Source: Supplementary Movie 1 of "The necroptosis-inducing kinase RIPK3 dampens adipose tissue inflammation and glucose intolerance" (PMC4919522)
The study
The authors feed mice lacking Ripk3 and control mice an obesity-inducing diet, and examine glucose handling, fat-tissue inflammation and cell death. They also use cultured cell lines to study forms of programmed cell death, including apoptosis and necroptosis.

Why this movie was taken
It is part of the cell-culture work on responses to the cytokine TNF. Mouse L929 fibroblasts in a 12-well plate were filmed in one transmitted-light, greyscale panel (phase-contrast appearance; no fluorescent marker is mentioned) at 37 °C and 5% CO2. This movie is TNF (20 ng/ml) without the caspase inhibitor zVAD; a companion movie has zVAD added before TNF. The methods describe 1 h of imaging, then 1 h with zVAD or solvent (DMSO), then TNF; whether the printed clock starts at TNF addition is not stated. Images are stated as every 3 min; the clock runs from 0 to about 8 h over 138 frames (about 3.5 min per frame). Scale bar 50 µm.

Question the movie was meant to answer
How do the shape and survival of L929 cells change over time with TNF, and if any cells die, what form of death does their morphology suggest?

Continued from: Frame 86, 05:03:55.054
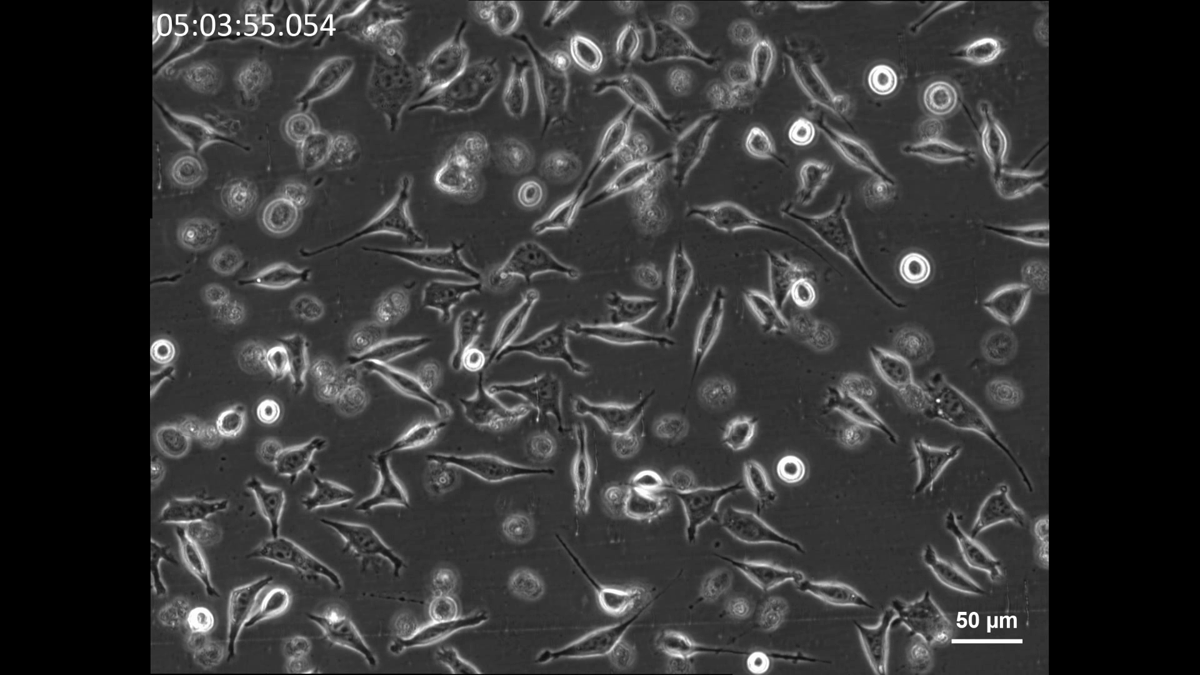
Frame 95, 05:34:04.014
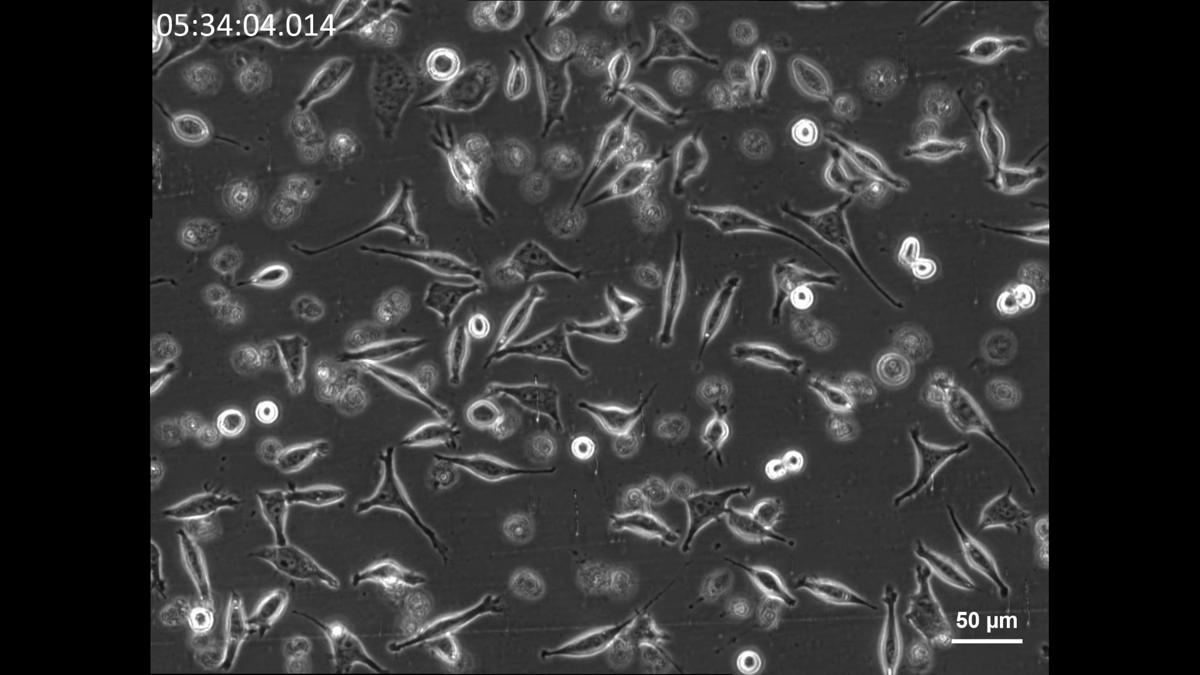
TNF exposure, if already under way, still has not stopped mitosis: three fibroblasts enter cytokinesis while others lyse. Two bright round cells, one at right and one below it nearer the centre, stretch and become two-lobed by about 5:24. A right-edge polygonal cell rounds by 5:07 and is a pair by 5:34. Each pair arises from one tracked cell with no neighbour pulled in.

The upper-left daughters die close together: the long-swollen one is a ghost by 5:07, and the other, which had stayed spread until about 5:00, swells and is a ghost by 5:13. As with the sisters right of centre, death seems linked within the pair.

Other cells vary in lead-up but end in swelling and lost contents. The tailed teardrop below centre rounded by 5:13, was a pale ring by 5:20 and a ghost by 5:24. At upper right, one bright round cell passes through a pale ring in about three minutes before it is a ghost at 5:13, while the cell beside it had stayed swollen for over ten minutes. None clearly leaves apoptotic bodies, so necroptosis remains the leading guess.

Retraction is still reversible: a cell right of centre bunched up by 5:13 and was spread again by 5:24.

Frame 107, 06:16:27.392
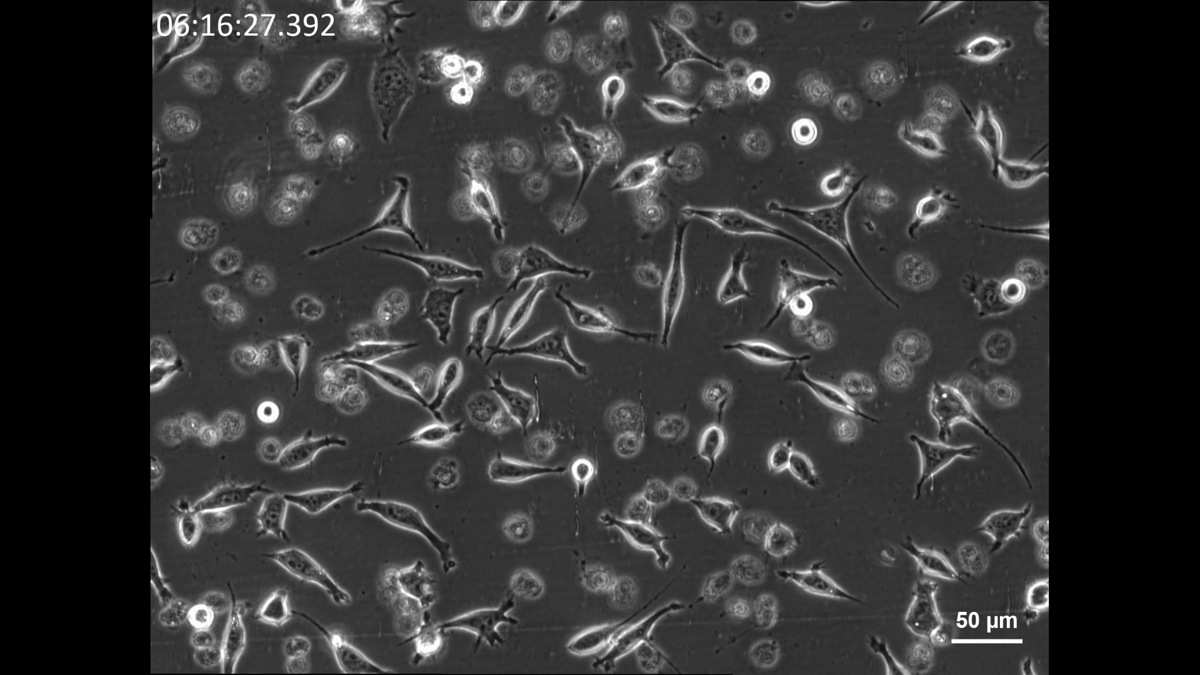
Division and death now meet in the same cells. The two-lobed cell at right loses its furrow between about 5:56 and 6:03, becomes one oblong body, then a swollen ring by 6:09 and a single ghost by 6:16, much as the early pair above the central cluster merged before lysing. The daughters had probably not fully separated, so swelling could have reopened the bridge between them, though the cause is a guess.

Other divisions succeed. Near the top, left of centre, a round cell divides by 5:44, and the flat cell beside it rounds, then divides by about 6:00; of the resulting four, one has begun to spread while three stay round. The pair below the dying one flattens into two attached cells, while only one right-edge daughter has spread.

Spread cells continue to die quickly. The triangular cell just below centre goes from attached at 5:40 to a swollen ring at 5:47 and a ghost by 5:56. Two cells above centre become rings at 6:03 and ghosts by 6:09. Swelling without clear apoptotic bodies still favours plausible necroptosis.

Retraction still has two outcomes: of two bright, retracted cells near the centre, one re-extends by about 6:03, while the other has swollen and left a ghost beside a spread spindle.

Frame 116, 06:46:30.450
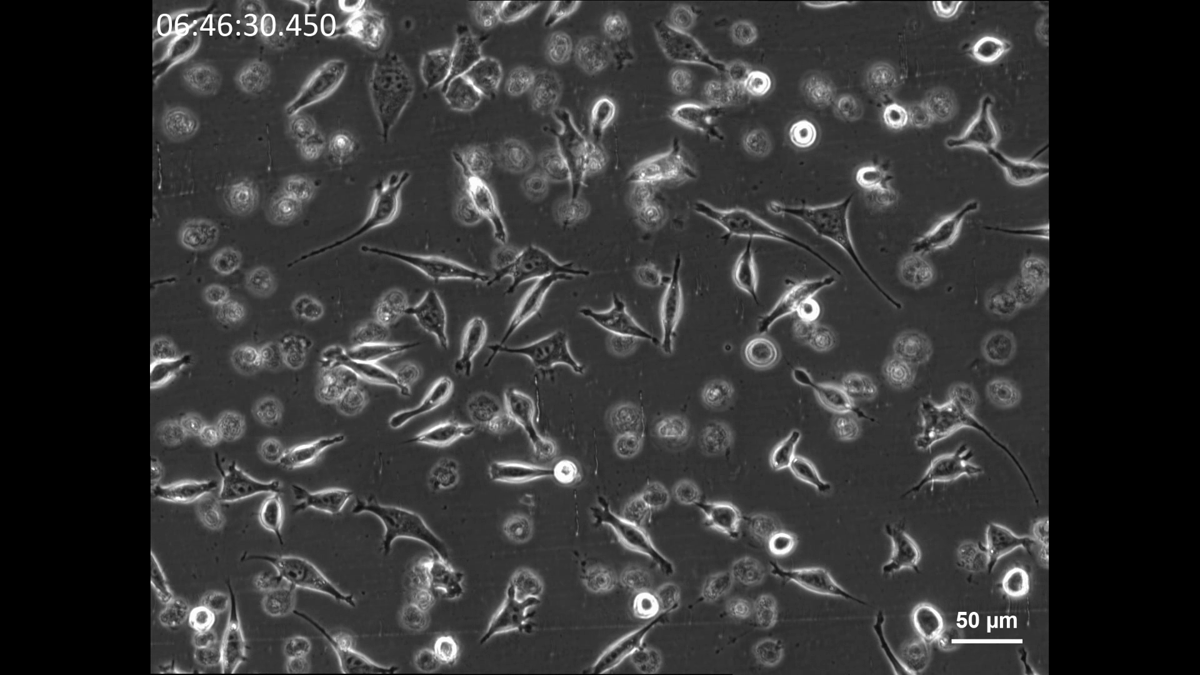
The fibroblasts keep dying by lysis, while one group of newly divided cells settles successfully. Near the top, left of centre, the last three round daughters of two neighbouring divisions flatten between about 6:23 and 6:40, and with their already spread sister now form a patch of four flat, polygonal cells that have rebuilt their adhesions.

The right-edge pair ends differently. Its round daughter swells into a pale ring from about 6:23, its flat sister draws in and pales beside it, and both are ghosts by 6:40, a third separate pair of sisters to die within minutes of each other. Just right of centre, a short teardrop cell swells into a ring by 6:23 and is a ghost by 6:26. The spindle to its upper right shortens from about 6:29, then is a swollen ring by 6:43. The long-bright round cell at left loses its contrast between 6:23 and 6:26.

The ghosts persist as single grainy remnants without clear apoptotic bodies, still favouring a lytic route, plausibly necroptosis. Retraction remains reversible: a spindle near the centre bunches up at 6:29 and re-extends by 6:43. The tailed cell below centre has rounded fully without paling, so its fate is open.

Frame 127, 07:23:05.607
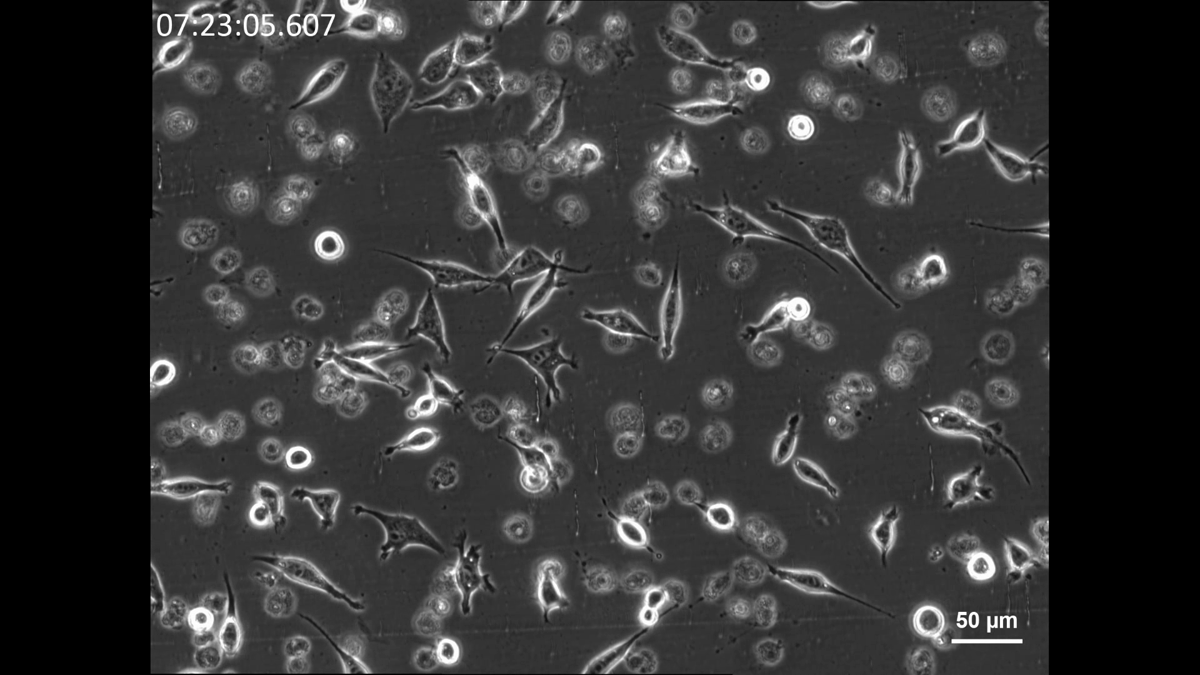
Lytic death continues among attached fibroblasts and resolves one open case: the tailed cell below centre that had rounded without paling was dying. It becomes a swollen ring by about 7:00 and a ghost by 7:13. The spindle touching it stays long until 7:03, shortens, rounds by about 7:20 and is now a swollen ring. A toxic signal from the ruptured neighbour is possible, but deaths are so scattered that coincidence is equally likely. Right of centre, a teardrop cell rounds by 7:03, is a ring by 7:09 and a ghost by 7:20. Swelling and lost contents, without clear apoptotic bodies, still favour plausible necroptosis.

Survivors remain active. A cell left of centre rounds by 7:00 but re-extends processes by 7:16-7:23, and the four sister cells near the top stay attached and are drawing apart. The bright round cell near the bottom becomes two-lobed by 6:53, by division, and its two lobes are still round. Several newly rounded cells, including a long-tailed spindle at left, have not yet paled, so their fates are open.

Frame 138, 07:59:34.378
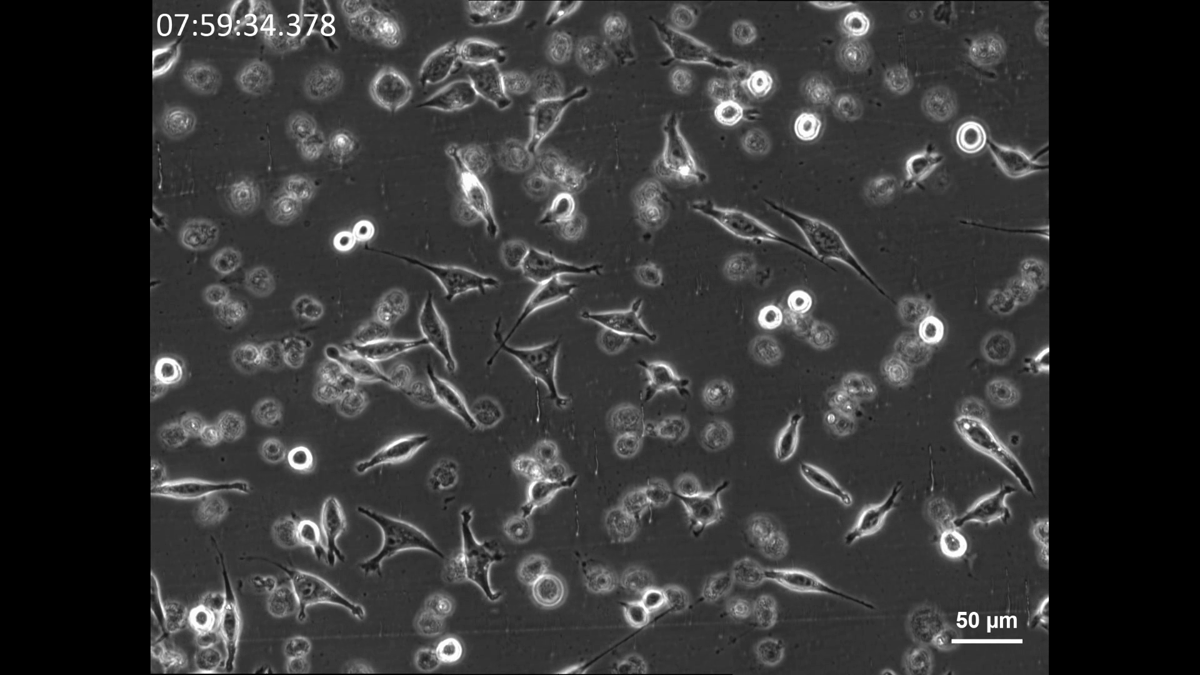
The fibroblasts end the movie as they have spent most of it: some lyse while others divide or recover. A spindle at upper left shortens by 7:36, is a swollen ring by 7:43 and a ghost by 7:52. Another at upper right rounds up by 7:43 but stays compact, bright and unchanged in size to 7:59, so it may be in mitosis rather than dying.

Two retracted neighbours below centre part ways: one is a ghost by 7:36, while the other rebuilds processes and is star-shaped at the end. A central spindle also rounds by 7:36 and is re-extending by 7:59. The commitment point therefore probably lies at swelling, not at retraction. The round cell at left elongates by 7:29 and divides, whereas the new pair right of centre is two neighbours, one of which retracted. The four sisters near the top and the pair right of and below centre are still spread, so some divisions yield lasting survivors.

Swelling and lost contents without clear apoptotic bodies make lytic death, plausibly RIPK3–MLKL necroptosis, the best reading. Morphology alone cannot prove it, and many cells remain attached.

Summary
L929 fibroblasts integrate survival and death signals cell by cell. In other work, TNFR1 drives NF-κB survival signalling, but L929 cells can also engage RIPK1, RIPK3 and MLKL, which permeabilises the plasma membrane. The population starts healthy, spread and cycling, with no wave of death by 0:54. Lytic deaths appear from about 1:20-1:31, in attached and rounded cells, and continue out of step to 7:59. A typical dying cell retracts or rounds, swells into a pale ring, then loses its dense cytoplasm and remains as a grainy ghost. The collapse often takes 7-14 minutes, but some cells plump up over half an hour, and one swelled while still tethered (3:17-3:24). Division continues alongside death (3:37, 5:24, 5:44-6:00 and after 7:29), and several retracted cells re-extend. By 7:59 ghosts outnumber intact cells by roughly two to one, by hand count. TNF timing is not stated; the ten-minute pause at 0:26-0:37 is a plausible point of addition, which would put the first deaths some 45-60 minutes later.

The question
Largely answered for form, not for molecule. Without zVAD, L929 cells die progressively and asynchronously by rounding, swelling, then abrupt loss of refractility. Examples run at 2:01-2:05, 3:17-3:24, 4:04-4:10, 5:40-5:56 and 7:36-7:52. I saw no clear apoptotic fragmentation, although brief blebbing could be missed between frames. In the companion movie on the same clock, zVAD-treated cells swell and ghost in the same way but much faster, and almost all are ghosts by 3:24. Caspase blockade thus hastens this death, as reported for TNF-treated L929 cells [PMC5085711], which argues against apoptosis followed by secondary lysis as the main route. Necroptosis is therefore the best reading, but shape cannot identify RIPK3 or MLKL. Neither movie is an untreated control, so the earliest deaths cannot be firmly assigned to TNF.

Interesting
First, retraction is often reversible (a cell below centre rebuilds its processes by 7:59), whereas I saw no clearly swollen ring recover. Commitment may lie at swelling. Moderately sure; film a membrane-impermeant dye with a calcium or MLKL reporter, then wash out TNF or add a RIPK1 inhibitor at each stage.

Second, sisters share a fate. Of nine divisions I could follow to an outcome, six ended with both daughters lysing together or within about 7 minutes (about 1:24-1:34, 1:34-1:41, 4:33, 5:07-5:13, 6:03-6:16 and 6:40), even when one had spread and the other was round. In three, both survived. Touching neighbours that only looked like a pair split, one lysing and one staying bright (2:18, 4:50). An open cytoplasmic bridge before abscission, or inherited signalling state, could explain this. Fairly sure of the pattern, unsure of the cause; photoactivate a cytoplasmic dye in one sister, and cut the bridge by laser before death.

Third, in three of these pairs (about 1:31, 1:34 and 6:03) the two bodies merge into one outline before rupture. Swelling might force a bridge open, or failed division might sensitise the cell. Moderate confidence in the merging; use membrane and midbody markers, and compare death rates in synchronised mitotic and interphase cells with and without TNF.

